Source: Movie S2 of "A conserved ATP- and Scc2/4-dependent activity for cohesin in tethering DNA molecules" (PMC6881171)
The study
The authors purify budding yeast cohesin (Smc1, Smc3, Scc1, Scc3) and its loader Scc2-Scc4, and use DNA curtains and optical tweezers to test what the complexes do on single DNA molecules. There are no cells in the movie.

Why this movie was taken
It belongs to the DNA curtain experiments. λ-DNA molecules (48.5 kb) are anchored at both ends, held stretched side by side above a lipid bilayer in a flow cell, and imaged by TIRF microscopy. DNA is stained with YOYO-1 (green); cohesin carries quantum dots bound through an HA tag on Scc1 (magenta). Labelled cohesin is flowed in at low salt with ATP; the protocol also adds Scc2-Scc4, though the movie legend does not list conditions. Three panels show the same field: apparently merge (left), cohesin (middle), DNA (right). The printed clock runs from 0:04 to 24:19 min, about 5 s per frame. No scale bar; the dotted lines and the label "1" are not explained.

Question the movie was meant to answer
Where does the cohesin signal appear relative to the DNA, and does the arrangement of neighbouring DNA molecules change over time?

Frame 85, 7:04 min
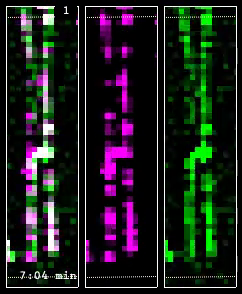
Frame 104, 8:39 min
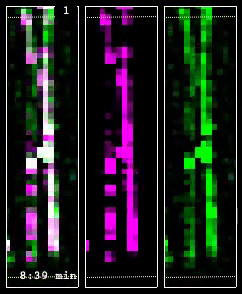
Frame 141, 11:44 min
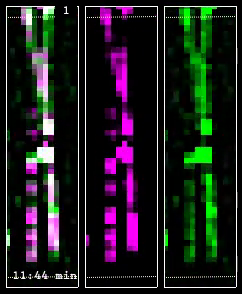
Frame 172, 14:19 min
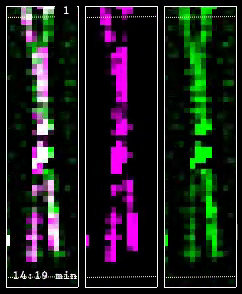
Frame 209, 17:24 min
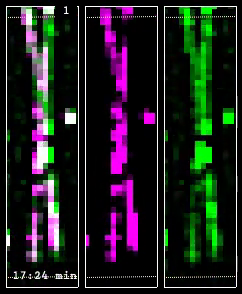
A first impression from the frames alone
Pairing happens where one DNA is nearly bare of cohesin, not where both are heavily occupied. Seen: before closure (about 7:39 to 12:29) the upper half of the weaker DNA carries only a few dim Scc1-linked spots and a long almost empty stretch, while the stronger DNA beside it is well occupied. This is the region that closes at 13:14 and tightens at 17:29. The lower halves carry cohesin on both molecules, nearly solid on the stronger one and bright discrete sites on the weaker one, and stay apart to 24:19. The notes conclude that occupancy alone is not enough. The pattern suggests something sharper: pairing may need a loaded DNA facing free DNA, because cohesin already on the second DNA could block capture, stiffen it or use up its slack. Established: bridging agents in general can lose efficiency when both surfaces are saturated. Inference: that applies here. Different anchor spacing, slack or sequence between the halves would give the same picture, and this is one pair.

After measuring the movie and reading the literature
DNA pairing tracks closeness, not one bare partner
In this movie a short stretch of DNA that pairs is almost free of visible cohesin on one of the two molecules, but two other movies show no such rule, and in one of them stretches coated on both DNAs closed as readily as one-sided stretches at the same spacing.

The first reader saw two stretched DNAs close where one carried little cohesin and stay open where both were coated, and proposed that a loaded DNA pairs best with a bare one.

The tests that would decide this (preloading one or both DNAs, titration, measured tension) cannot be run on movies, and the tests that could be run came out against the rule. In S2 the contrast is real: late before closure, the weaker DNA's median label is 35 in 21 closing rows and 150 in 15 open ones. But the bare stretch is short, lies between spots labelled on both DNAs, and 10 of the 21 closing rows carried label on both. Narrowing had begun minutes earlier. The 13:14 step moves heavily labelled spots by 0.8-0.9 pixel and bare rows by 0.2-0.7, so it is not confined to either. Doubly labelled rows just below also narrow, to 2.2-2.5 pixels.

The pattern repeats in 0 of 2 other pairs: the correlation of weaker-DNA label with final separation is +0.52 in S2, -0.18 in S1, -0.08 in S3. At matched spacing in S1, 12 of 12 doubly labelled rows and 6 of 6 one-sided rows closed, at similar times (hand count). In S3, 25 of 30 closing rows were labelled on both, with the caution that colours bleed across.

What predicts closing best is prior closeness (3 of 3 movies), and S1 visibly zips outward from its middle. This is partly circular, and fails for closure time in S2. I had expected zipping to start at cohesin-rich contacts; closure order does not show it, with 3 of 7 earliest rows in S2 doubly labelled and 1 of the first 4 in S1. What starts the closing, and why the lower S2 arm stalls, is therefore unknown. A stall by high coverage has an H-NS precedent, but the display is clipped, cohesin favours AT-rich DNA, and S1 points the other way.

The nearest paper is the source itself. It reports pairing in these movies and draws cohesin on both DNAs before a growing paired zone. Its tweezer work finds that cohesin already loaded on DNA did not capture a second duplex, and that bridges need segments close together during loading. That argues against the proposed mechanism. What is left as new is only a negative: in three pairs, one-sided coverage is not a general requirement for pairing.

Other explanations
1. A loaded DNA needs a bare partner (about 5%). For: S2 only. Against: no repeat in 2 of 2 movies; the S1 spacing-matched rows; S3 doubly labelled rows close; the paper's tweezer test.

2. High coverage on both DNAs slows zipping (about 7%). For: open S2 rows are the most labelled, 11 of 15 at least 60 on both; under the two-peak test S2 rows at frames 46-75 closed in 9 of 17 and at 105-157 in 7 of 19 (hand count). Closure time rises with weaker-DNA coverage in S3 (+0.35). Against: it falls in S2 (-0.31) and S1 (-0.27 to -0.40); S1 13 of 15 and S3 5 of 8 two-peak rows closed.

3. Zipping seeded at cohesin-rich contacts (about 15%). For: contacts flank the bare part; gap-filling signal in S1 at y79-106. Against: the closure-order test above.

4. Tension, slack or hidden attachment in the lower arm (untestable here; the remainder). Static spacing alone is not enough.

5. Contributors, not exclusive: AT-biased cohesin binding (r=0.90, fig. S2D) ties occupancy to position; unlabelled cohesin and clipping hide true coverage. DNA orientation is not stated.

6. Drift or splice: unlikely, anchor-near rows y35 and y255 shift 0.0-0.1 px in the step.

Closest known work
PMC6881171 (opened): nearest, the source. Same: pairing movies, bridges need proximity, loaded cohesin cannot capture a second duplex in tweezers. Not there: per-row occupancy against closure; what I add is a negative result in three pairs.

PMC5786502 (opened, passages): DNA-bound fission yeast cohesin captures a second DNA only if single-stranded; bulk assay. Same question of loaded complex meeting free DNA, negative for duplex.

PMC7875533 (opened, passages): yeast cohesin bridges bring in more cohesin; clustering favoured by high cohesin and low salt. Same direction as growth from contacts; ATP-independent clustering.

PMC4337669 (opened, passages): high H-NS:DNA ratio switches bridged filaments to linear ones. The known form of "too much coat stops bridging"; different protein.

PMC13539107 (search abstract only): SMC bridging condensation.

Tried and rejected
Own first explanation (closing starts at cohesin-rich contacts): not borne out by closure order, now a rival. Static spacing as the cause in S2: halves start about equal. Drift: rejected. Occupancy as general predictor: sign differs among movies. No P values: neighbouring rows are correlated and each movie is one pair. S3 DNAs are 2-3 px apart, so colours bleed across; the two-peak test leaves 8 rows (frames 56-65). S2 fits at y134-145 fail (saturated cluster, dim gap) and were left out of the closure-order test. Cannot be run here: preload one or both DNAs, titrate cohesin, measure tension, image with no ATP or no loader (no such control movie is supplied).

